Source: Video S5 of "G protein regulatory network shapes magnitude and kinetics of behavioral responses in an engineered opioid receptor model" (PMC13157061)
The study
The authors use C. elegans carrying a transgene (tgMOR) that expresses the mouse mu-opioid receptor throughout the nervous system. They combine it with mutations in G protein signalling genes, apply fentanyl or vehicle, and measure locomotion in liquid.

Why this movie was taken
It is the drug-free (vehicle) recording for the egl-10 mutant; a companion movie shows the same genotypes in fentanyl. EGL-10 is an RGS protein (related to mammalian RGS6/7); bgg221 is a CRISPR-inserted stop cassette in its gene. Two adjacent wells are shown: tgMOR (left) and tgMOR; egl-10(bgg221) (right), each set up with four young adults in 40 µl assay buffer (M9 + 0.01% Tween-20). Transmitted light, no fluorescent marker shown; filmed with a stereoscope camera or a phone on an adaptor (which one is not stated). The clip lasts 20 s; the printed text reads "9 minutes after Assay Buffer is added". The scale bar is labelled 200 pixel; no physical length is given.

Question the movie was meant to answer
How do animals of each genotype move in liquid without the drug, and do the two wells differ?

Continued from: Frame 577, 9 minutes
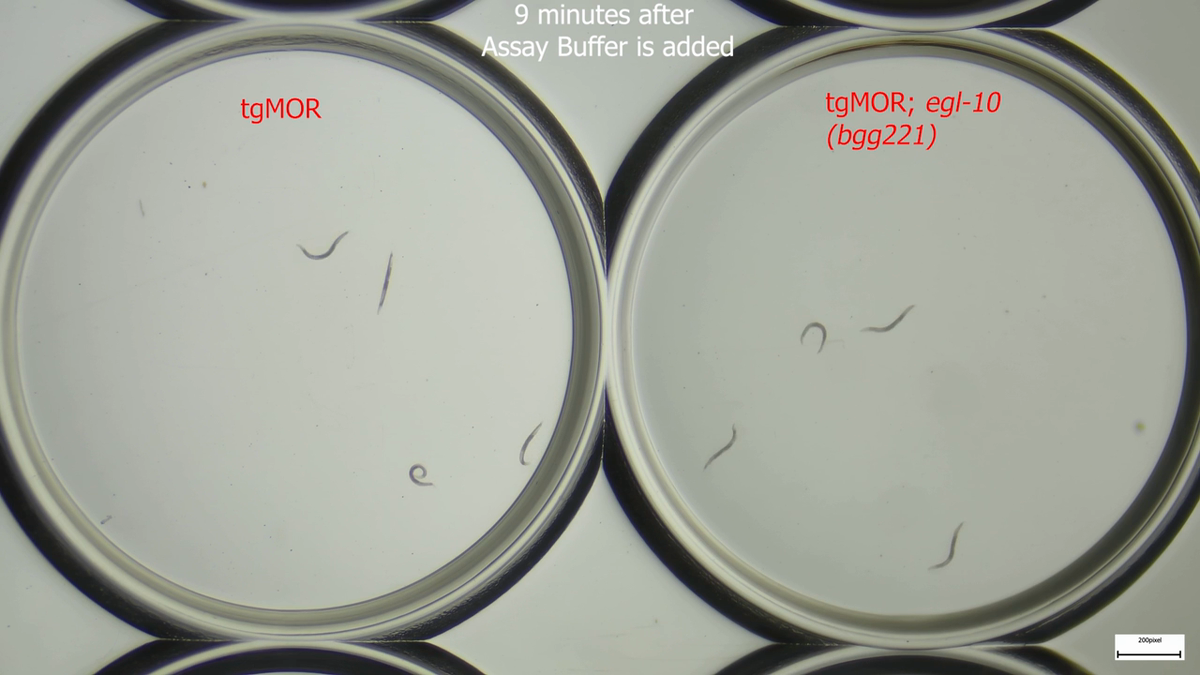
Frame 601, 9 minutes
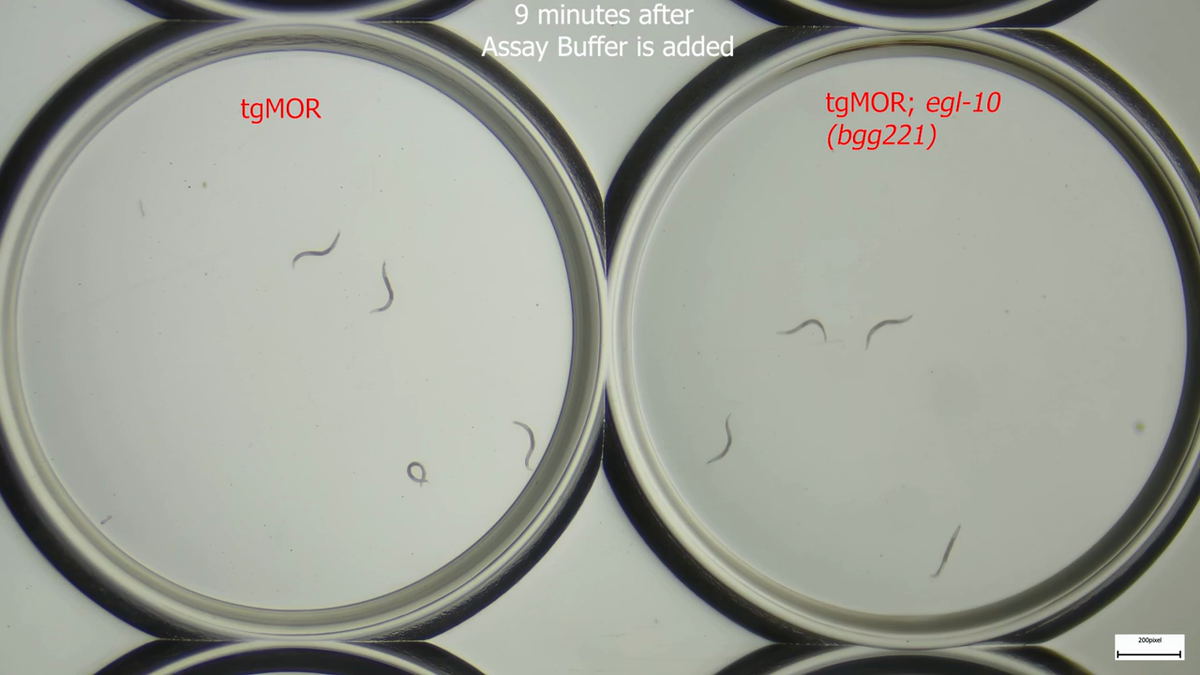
The upper-right tgMOR worm restarts its swimming rhythm. From nearly straight, it bends slightly one way, then more deeply the other, then reverses into a broad C. Its motor circuit was therefore only briefly quiet, or its bending was partly hidden from view.

The lowest tgMOR worm stays coiled throughout, drawing its free end inward only at the end. One-sided contraction probably persists with a small late adjustment, so a long coil again occurs with EGL-10 intact. The tgMOR worm at the wall deepens a C, passes through an S and bends the opposite way.

The formerly long-curled egl-10 worm and the upper-left tgMOR worm both return to their starting bends after about five-sixths of the interval, and the upper egl-10 worm repeats its arch slightly sooner. This supports comparable active beats without the drug. The lower-left egl-10 worm, now clear of the wall, completes a full reversal and ends in one of its deeper swimming bends, so the wall may have contributed to its earlier shallow flexing. The lower-right one flexes once more and then flattens to nearly straight. Excess Go signalling could weaken or interrupt its drive, but lulls occur in both wells.

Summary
Swimming comes from motor neurons that alternately contract and relax the body-wall muscle on the two sides. From other work, Go signalling through GOA-1 restrains their transmitter release, and EGL-10 inhibits GOA-1 (PMC2996360). All footage is labelled 9 minutes after buffer and lasts 20 s; the times below are within it. At the start, seven of eight animals swam, while one egl-10 worm held a near-ring for about 4.8 s before releasing. From about 6 to 9 s, egl-10 output became patchy, with coils and pauses, while most tgMOR worms kept cycling. The upper egl-10 worm bent slowly, at roughly 1.2-1.7 s per cycle, from about 7 to 13 s and then recovered. The lowest tgMOR worm held a coil from about 8 to 9.5 s, and by about 12 s every egl-10 animal had coiled and released. From about 10 to 13 s the formerly long-curled egl-10 worm was among the fastest swimmers. It coiled again near 14.5 s, but its free part kept swinging at swim pace, and the coil unwound into swimming by about 18 s. At the end, the lowest tgMOR worm was coiled again.

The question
Without drug, both genotypes swim with alternating bends broken by coils and lulls. Active beats take a median of 0.60-0.67 s per cycle in the tgMOR worms and 0.53-0.60 s in the egl-10 worms, so losing EGL-10 does not slow active strokes here. Two differences are possible. The lower two egl-10 worms typically bend through about 100 degrees peak to peak and the upper one about 130, against about 165-210 in the tgMOR worms; the fourth egl-10 worm matches tgMOR. The egl-10 animals also spend longer curled, roughly 12 s against 5 s summed over four worms, but about two-thirds of that comes from one animal. In the paper's other vehicle movie (Video S3), one tgMOR worm stays curled for most of the 20 s, so long curls do not need EGL-10 loss. Four animals per well over 20 s cannot establish equality or a small defect. In the companion movie with 40 µM fentanyl (Video S6), three of four egl-10 animals barely bend while three tgMOR animals still swim. That separation between the wells is far larger than any here.

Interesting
1. Swimming pace looks spared, although egl-10 mutants are known to be sluggish (PMC2996360). Swimming may rely less on EGL-10, or other RGS proteins may compensate, with the weakness exposed only when the receptor is driven. Confidence is moderate for sparing and low for the cause. Test the same animals on agar and in liquid, adding goa-1 loss, other RGS mutations and neuronal EGL-10 rescue.

2. A coil can coexist with the swim rhythm. During its second long coil, the formerly long-curled egl-10 worm kept swinging its free part every 0.67 s, whereas during its first hold it was almost motionless for nearly 4 s. Coils may thus be of two kinds: a one-sided contraction added to a running rhythm, and a true pause. Coiled turns in crawling worms also combine a body wave with a curvature pulse (PMC5030097). Confidence is moderate for the observation, low for any genotype effect. Score both kinds blind in many animals, then image calcium in motor neurons or opposing muscles during coils.

3. The lower egl-10 worms often bend shallowly, yet both also coil and make deep bends, so any weakness is not a fixed muscle limit. Unsteady transmitter release is a guess; wall contact, viewing angle or individual variation could contribute, and one tgMOR worm at the wall in Video S3 bent as shallowly. Measure curvature in many animals away from walls, with aldicarb sensitivity as an indirect test of acetylcholine release.

